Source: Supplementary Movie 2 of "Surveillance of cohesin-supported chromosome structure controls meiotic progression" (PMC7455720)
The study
The authors remove chromosome-structure proteins at chosen times from germ cells of adult C. elegans hermaphrodites and ask what this does to nuclei in meiotic prophase. One tool is an auxin-inducible degron (AID) on SYP-2, a component of the synaptonemal complex (SC), the structure that bridges paired homologous chromosomes.

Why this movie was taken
It is the no-auxin control. A live, immobilised worm (mScarlet::syp-3; syp-2::AID; PLK-2::GFP) carries the degron tag but was not given auxin. Red is mScarlet::SYP-3, another SC component. Green is PLK-2::GFP, a Polo-like kinase; the authors use its aggregates on the nuclear envelope as a marker of active chromosome movement. Single two-colour view of the germline, with mid pachytene at left and late pachytene at right. Filming covers 7 min; the methods give Z-stacks spaced 0.8 µm, every 10 s, 60x lens. No clock or scale bar is visible in the frames supplied.

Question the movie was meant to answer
Without auxin, how are the red and green markers distributed in nuclei across this region, and does either change over the filming?

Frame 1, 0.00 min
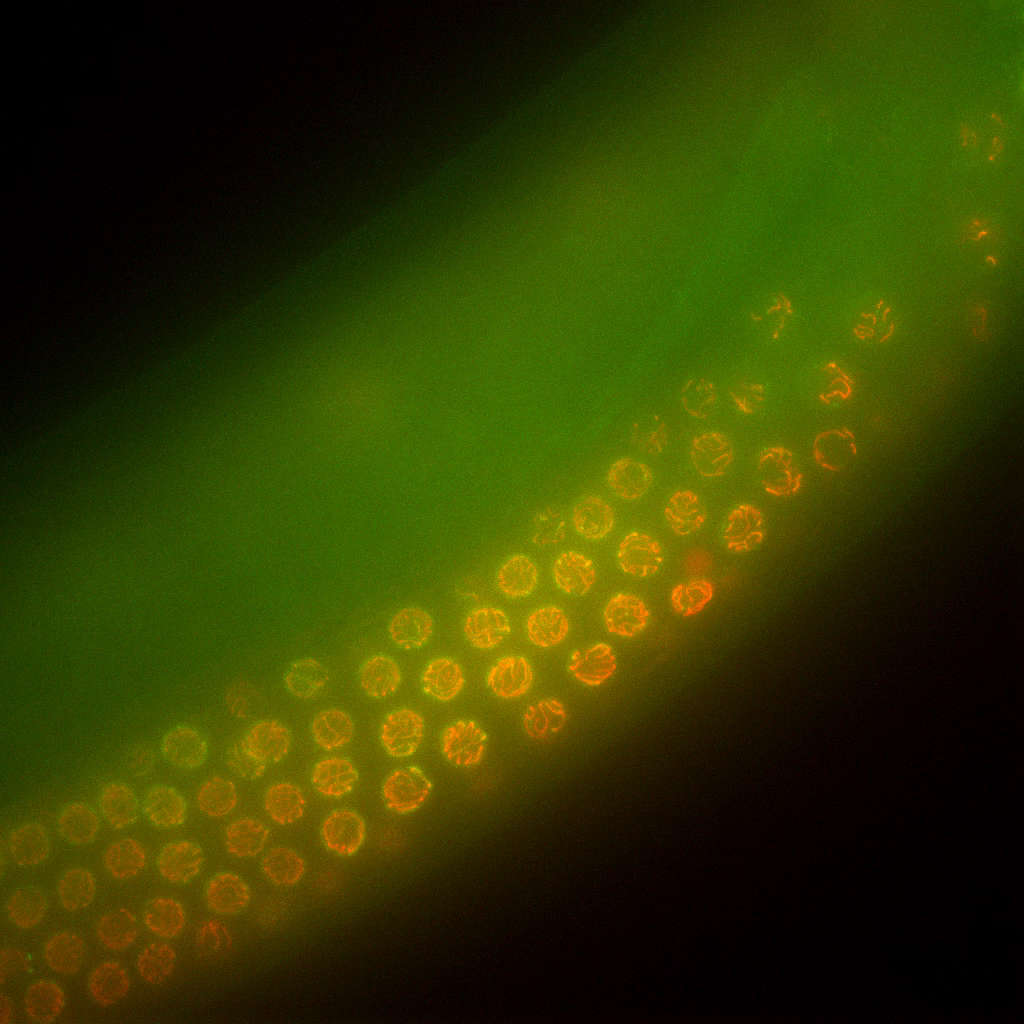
Each nucleus in this part of the hermaphrodite gonad is a germ cell in meiotic prophase, and position along the tube stands in for time: germ cells progress from mid pachytene at one end of the row to late pachytene at the other. By pachytene the SC holds homologous chromosomes together lengthwise. Earlier in prophase, other work shows, PLK-2 gathers at chromosome ends (pairing centres) on the nuclear envelope, where LINC-complex bridges connect them to cytoplasmic motors; in pachytene it moves onto the SC [PMC5384771]. The study asks whether pachytene nuclei still depend on SYP-2 to hold that quiet state; here SYP-2 carries the degron but no auxin was given, so it should remain.

Most nuclei look synapsed. mScarlet::SYP-3 forms continuous, winding threads, so the tag evidently permits SC assembly. PLK-2::GFP marks a thin, patchy rim and overlaps many threads, as expected if vigorous chromosome movement has subsided. One nucleus at the mid-pachytene end differs: two compact PLK-2 foci sit at one edge, as in younger nuclei. Toward late pachytene the threads separate and the PLK-2 rim weakens relative to SYP-3, though depth may contribute. The broad PLK-2-channel haze is probably cytoplasmic kinase plus gut autofluorescence. One frame cannot show motion.

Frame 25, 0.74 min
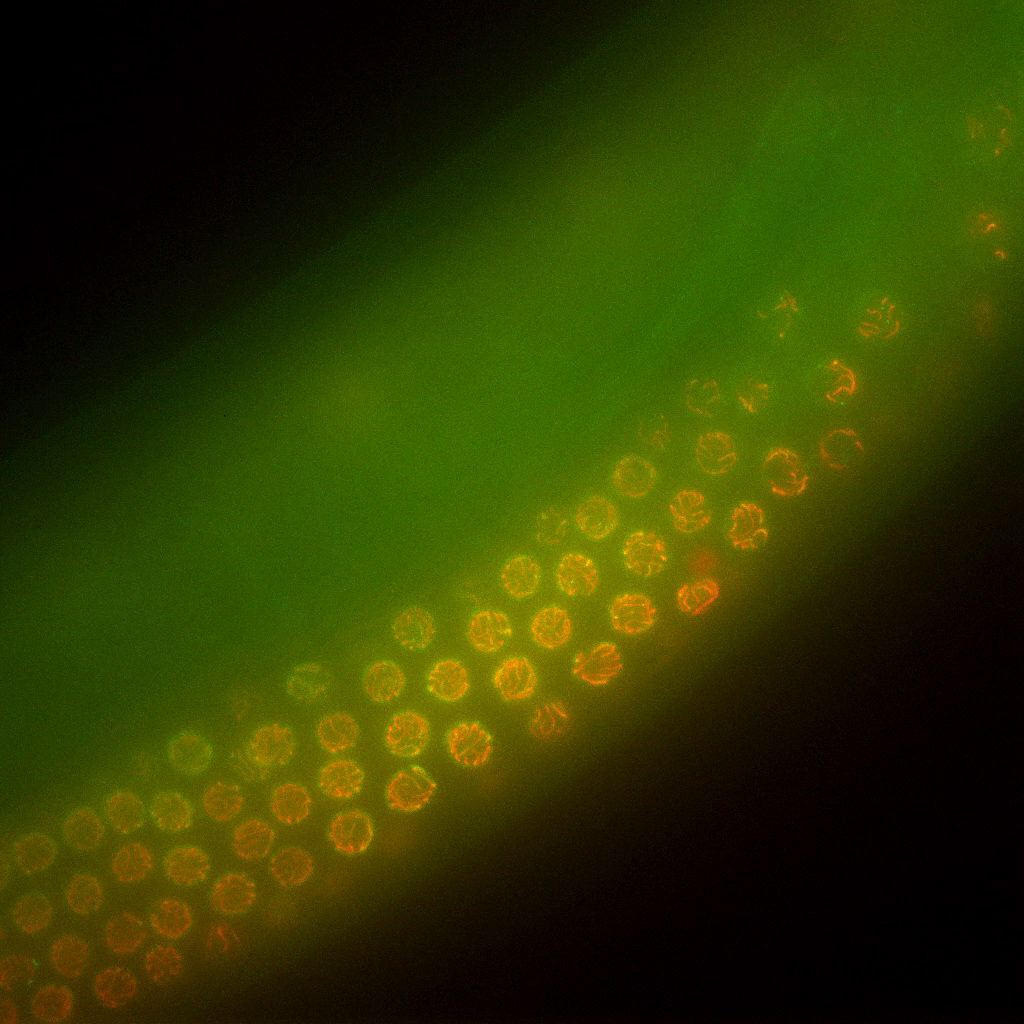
Most pachytene nuclei hold their state over these 45 seconds, but one at the mid-pachytene end keeps moving its PLK-2. Its two envelope foci, about a third of a nuclear diameter apart at the start, spread to about half a diameter by 0.4 min and stay apart. They behave like chromosome ends still drawn along the envelope by motors, and the nucleus probably lags its neighbours.

Elsewhere SYP-3 stays in continuous threads with a recognisable layout: the nucleus with nearly parallel tracks at the outer edge of the row still has them. PLK-2 keeps its thin rim and its overlap with the threads. One mid-row nucleus carries a stronger PLK-2 patch on its envelope, and that patch stays on the same side throughout. In earlier prophase, other work shows envelope aggregates travelling, fusing and separating [PMC3591285], so this persistence suggests little net motor pull on the chromosome ends there.

Nuclei also shift slightly together in the same neighbour order, so the gonad or worm is probably moving. A few edge nuclei show fewer or fainter threads, which a small focal change would explain without SC loss.

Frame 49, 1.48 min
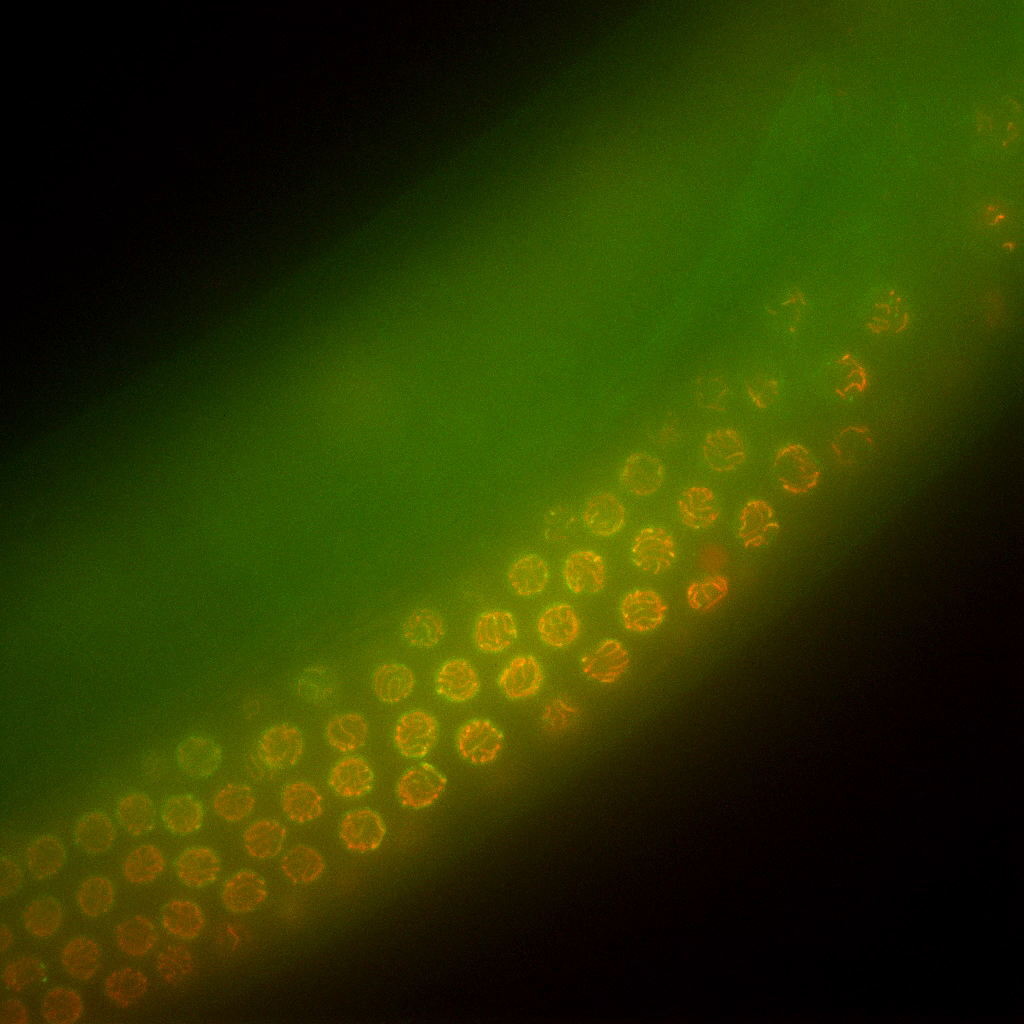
The pachytene nuclei stay synapsed, but some are turning slowly. SYP-3 remains in continuous threads. The parallel tracks in the outer-edge nucleus have rotated by roughly 10° since the start, and a PLK-2 focus at their end has moved the same way along the rim; a mid-row nucleus has turned by about 15°. The tissue as a whole has turned by less than 1°. The chromosomes of such a nucleus therefore move as one set, probably as the whole nucleus rotates, rather than each end being pulled independently. Other nuclei show little rotation; one mid-row nucleus has nearly parallel bars where its threads were more tangled, which a change of focal level could also produce.

PLK-2 still lies along rims and threads, and the envelope patch stays on the same side at similar strength. The two foci in the nucleus at the mid-pachytene end come closer again, from about half to a third of a nuclear diameter apart, while its SYP-3 is packed into a crescent. No aggregates build up elsewhere, so early-prophase behaviour is confined to that nucleus. The fading outermost nuclei are probably leaving focus rather than losing SC.

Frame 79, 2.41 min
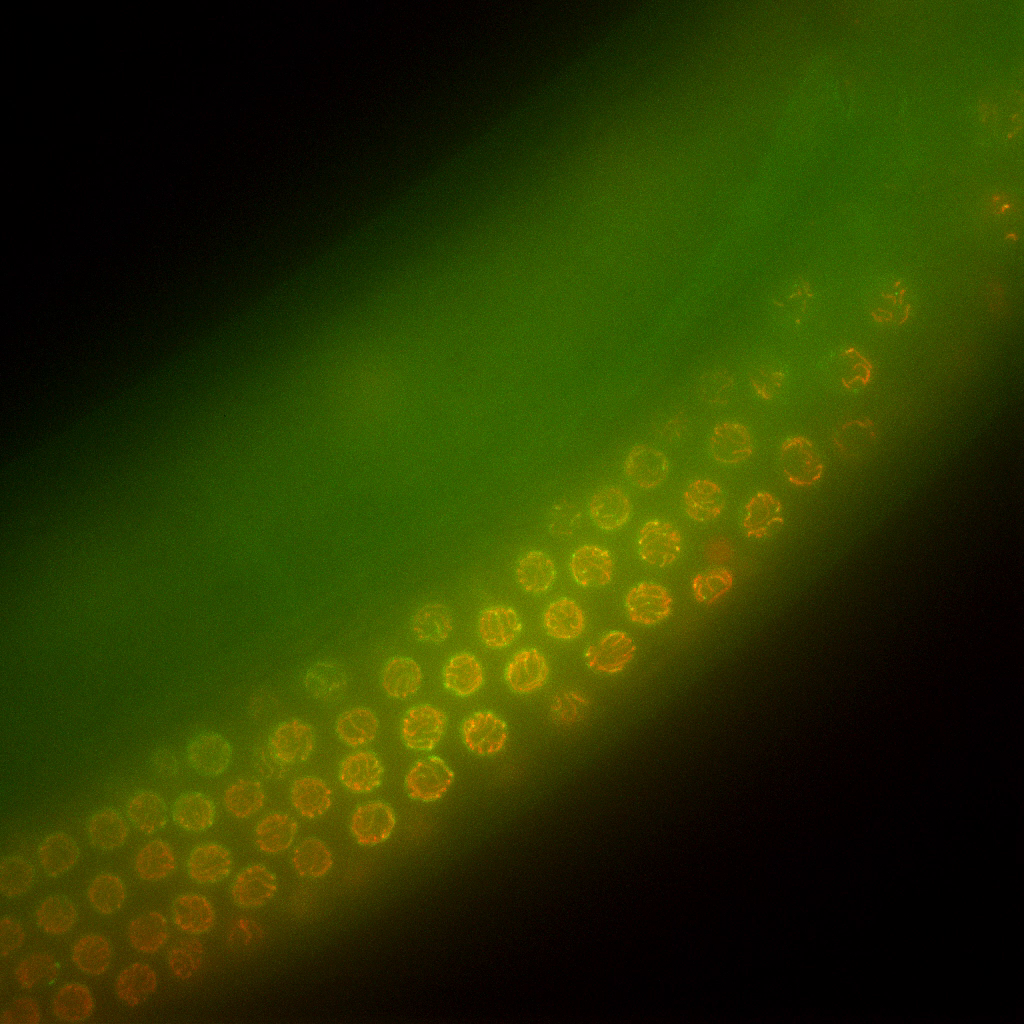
The germ cells keep their synapsed state through this interval, and the outer-edge nucleus continues its slow turn. Its SYP-3 tracks have now rotated by about 20° since the start and lie more nearly along the row, and the PLK-2 focus at one end of the bundle moves the same way along the rim. Tracks and focus turning together is better explained by rotation of the nucleus, or of its whole chromosome set, than by a changing focal plane; whether motors or passive flow drive it cannot be told. The nucleus with parallel bars keeps them upright, so the turn is not shared by the whole row.

PLK-2 remains on rims and threads. The patch-bearing nucleus holds its arc on the same side. At the mid-pachytene end, the nucleus with crescent-shaped SYP-3 keeps two PLK-2 foci, which draw apart again from about a third to half of a nuclear diameter. The outer-edge focus brightens, then weakens, perhaps by passing through focus. Local PLK-2 thus persists at probable chromosome ends in a few nuclei, without a row-wide increase. The shared drift continues with neighbour order intact, again pointing to movement of the gonad or worm.

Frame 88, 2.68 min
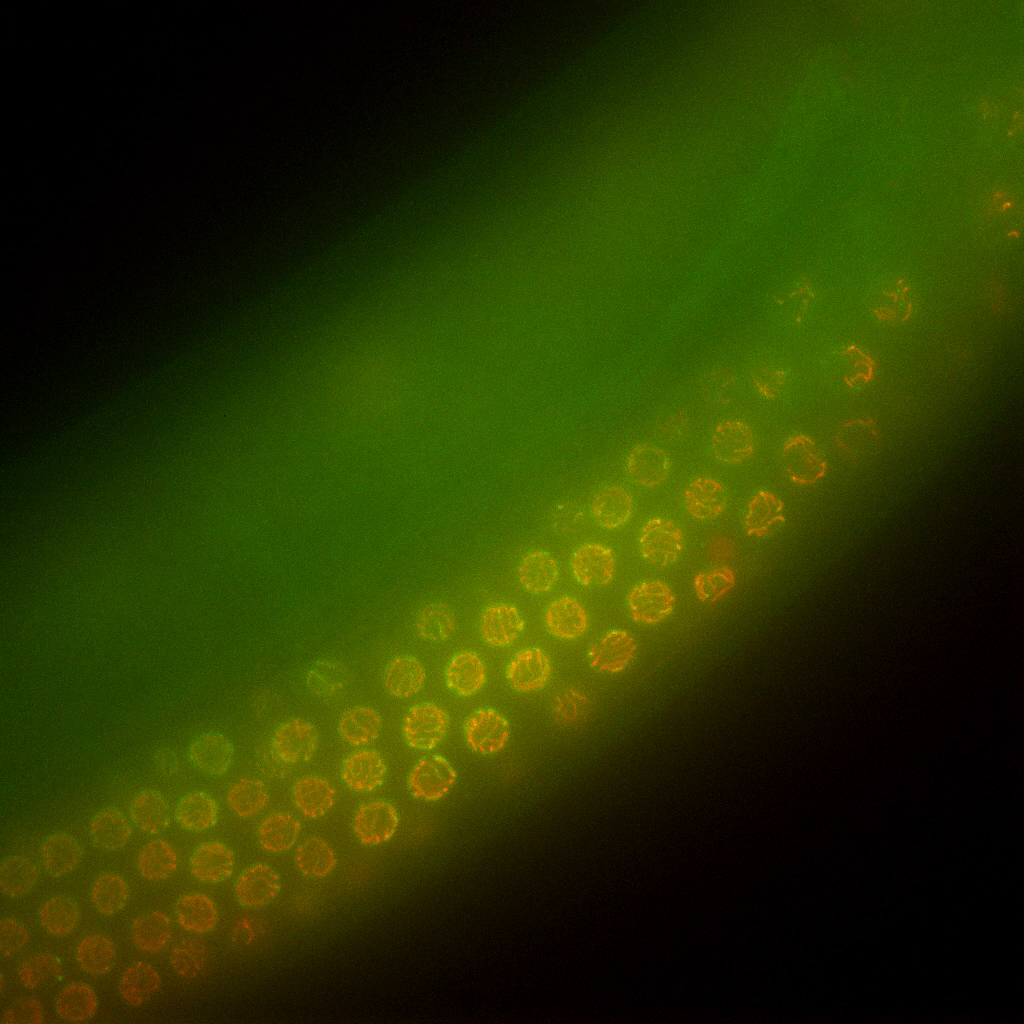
The germ cells stay synapsed, and little changes inside most nuclei. SYP-3 threads remain continuous. The upright bars in the mid-row nucleus and the oblique bundle at the outer edge keep their layouts, so any sliding or rotation is too slow to show clearly on this timescale. The interval holds only one new time point, reached in one small shared step of all the nuclei, so it says little about brief jerks.

PLK-2 keeps its rim and thread pattern. In the patch-bearing nucleus the arc stays on the same side of the envelope at about the same peak strength, so it has neither travelled round nor split. In the crescent-shaped nucleus at the mid-pachytene end, both PLK-2 foci persist and are at least as bright as before, still nearly half a nuclear diameter apart. They have not dispersed, so the kinase probably remains bound at chromosome ends there.

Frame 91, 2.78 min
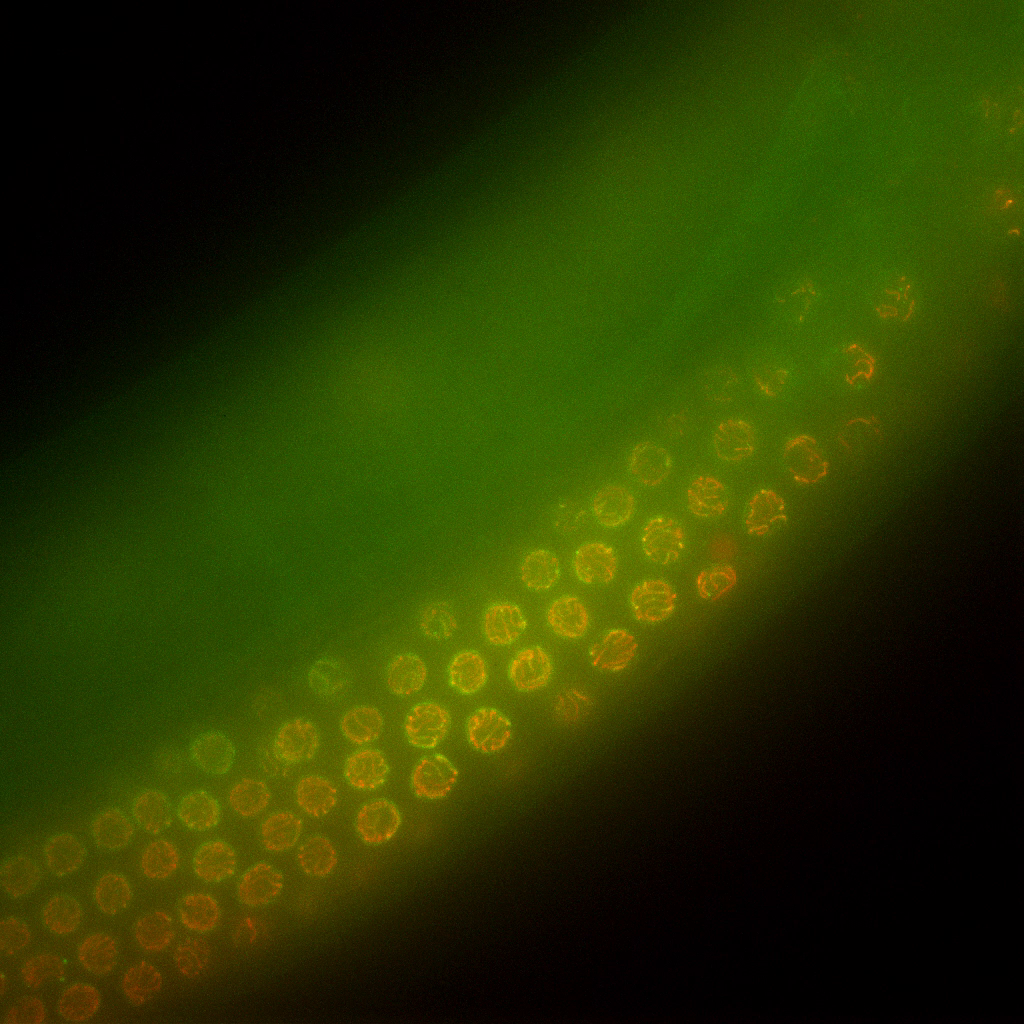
The germ cells stay synapsed over these six seconds, and the state of the SC and of PLK-2 does not visibly change. SYP-3 threads remain continuous and keep their paths as closely as between earlier successive time points: the upright bars in the mid-row nucleus are still there, and the outer-edge bundle keeps its oblique tracks. The nuclei make only a slight shared shift. With one new time point, this shows that chromosomes did not rearrange abruptly in that step, not that they were still in between.

PLK-2 keeps its rim and thread pattern, and the envelope arc stays on the same side. The two foci of the crescent-shaped nucleus at the mid-pachytene end also persist, at nearly the same spacing. That nucleus therefore still differs from its quiet neighbours, although it shows no large movement in this brief step.

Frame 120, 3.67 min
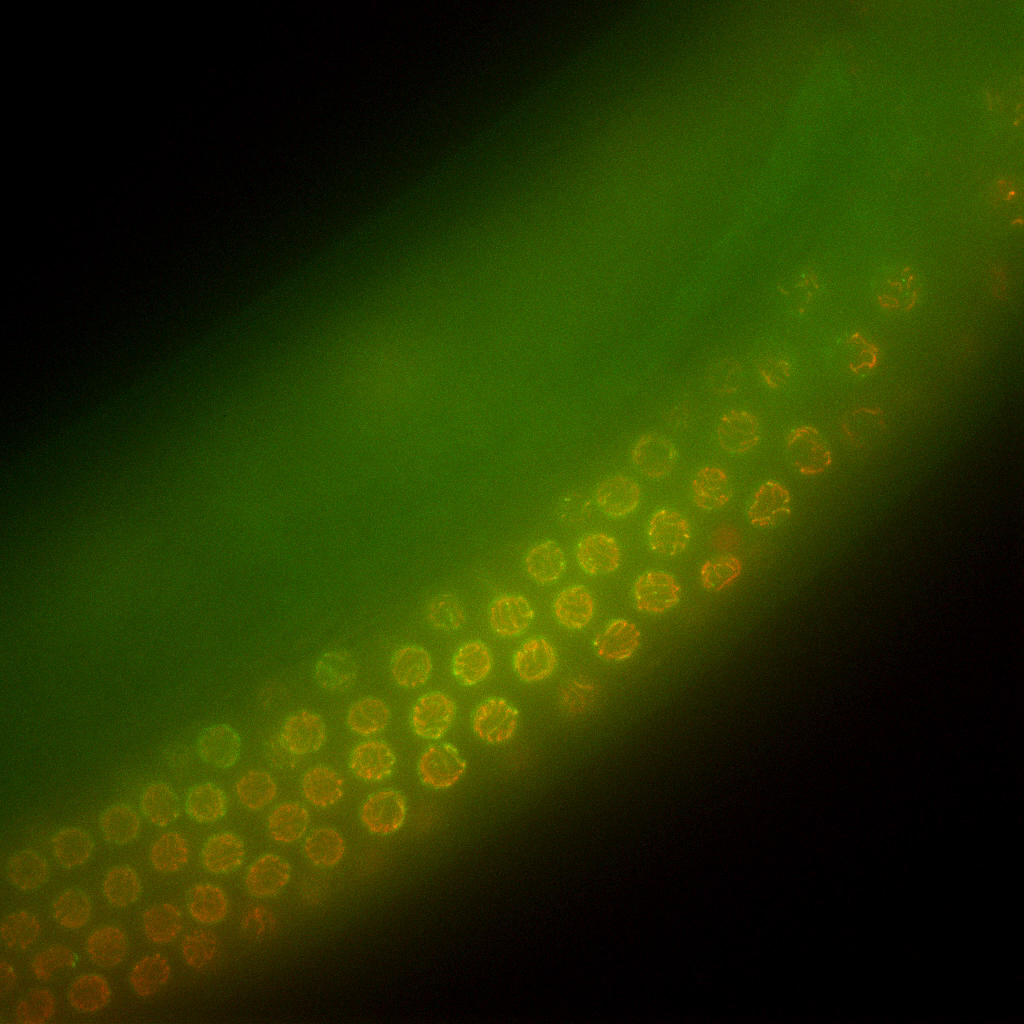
The nucleus with crescent-shaped SYP-3 shows active PLK-2 movement while its pachytene neighbours stay quiet. Its two envelope foci stay nearly half a nuclear diameter apart until about 3.2 min, then close to about a fifth of a diameter by 3.5 min, merging almost into one streak. The crescent does not turn with them, so chromosome ends are probably being drawn together along the envelope. Other work shows mobile envelope aggregates fusing and separating in earlier prophase, and lasting where synapsis or crossover steps are unfinished [PMC3591285]. This nucleus probably lags.

Elsewhere SYP-3 threads remain continuous. The upright bars in the mid-row nucleus are clear, and the outer-edge bundle keeps its oblique tracks. Several other nuclei, including a late-pachytene one, show modestly altered thread paths, through slow sliding, rotation or optical sectioning. PLK-2 still marks rims and threads. The arc in the patch-bearing nucleus is patchier and weighted more toward its outer end, without leaving that side. No aggregates build up along the row. The nuclei drift together in unchanged order, again indicating gonad or worm movement.

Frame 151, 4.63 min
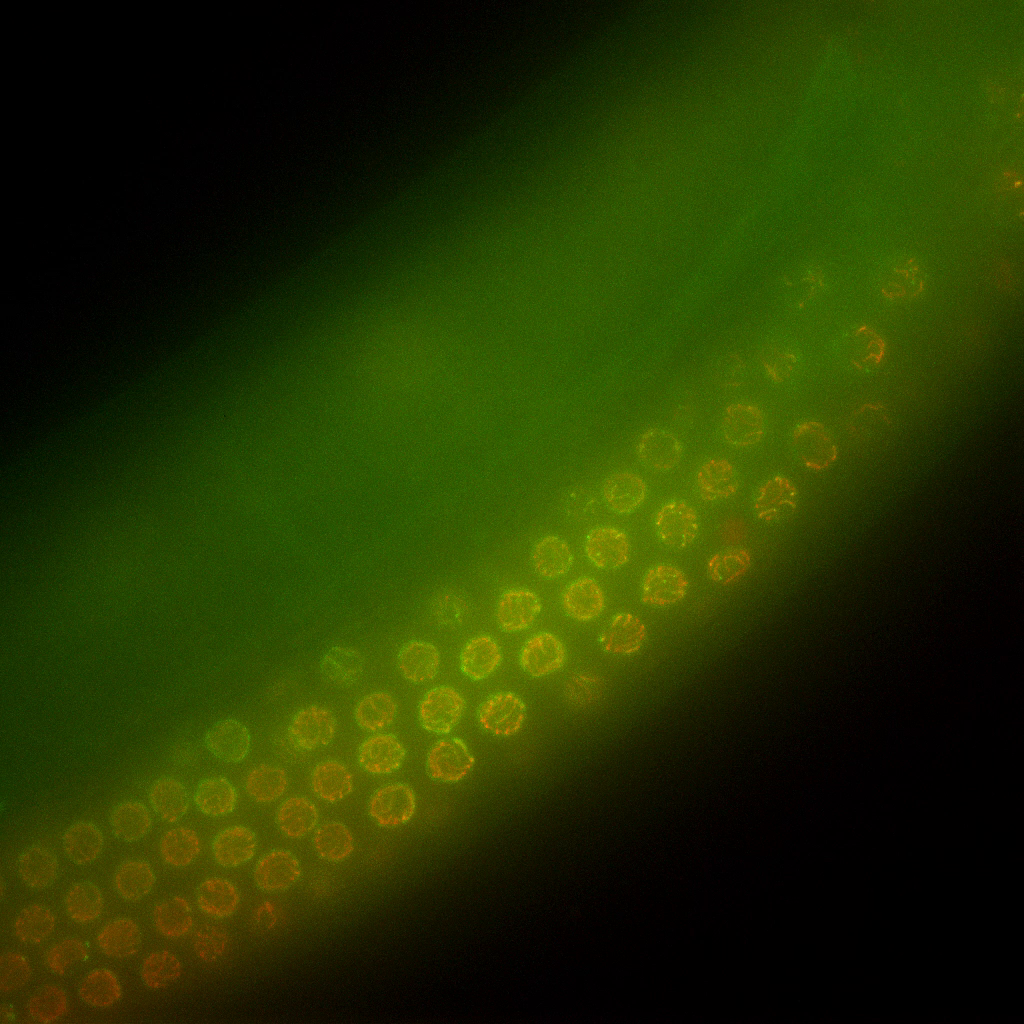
The crescent-shaped nucleus at the mid-pachytene end completes an approach and separation of its PLK-2 foci while the other germ cells keep their SC quietly. The foci lie closest at about 3.7 min, nearly touching in one elongated streak, then part to about a third of a nuclear diameter by 4.1 min and remain so. This resembles the meeting and parting of chromosome ends in earlier prophase.

SYP-3 still forms tracks throughout the row. Several nuclei now show shorter or more broken thread segments, including late-pachytene ones, but such a shared change is better explained by a small focal shift than by SC disassembly. The upright bars in the mid-row nucleus and the oblique outer-edge bundle remain recognisable. In the patch-bearing nucleus, PLK-2's envelope arc looks slightly stronger midway, then less so, without leaving its side, so it probably marks a region under little net pull, though exchange of kinase molecules would be invisible.

Drift brings further nuclei with PLK-2 foci into view at the mid-pachytene end, one with a single focus and one with a cluster. Aggregates thus seem commoner toward younger nuclei, as expected if the last of them are dissolving there.

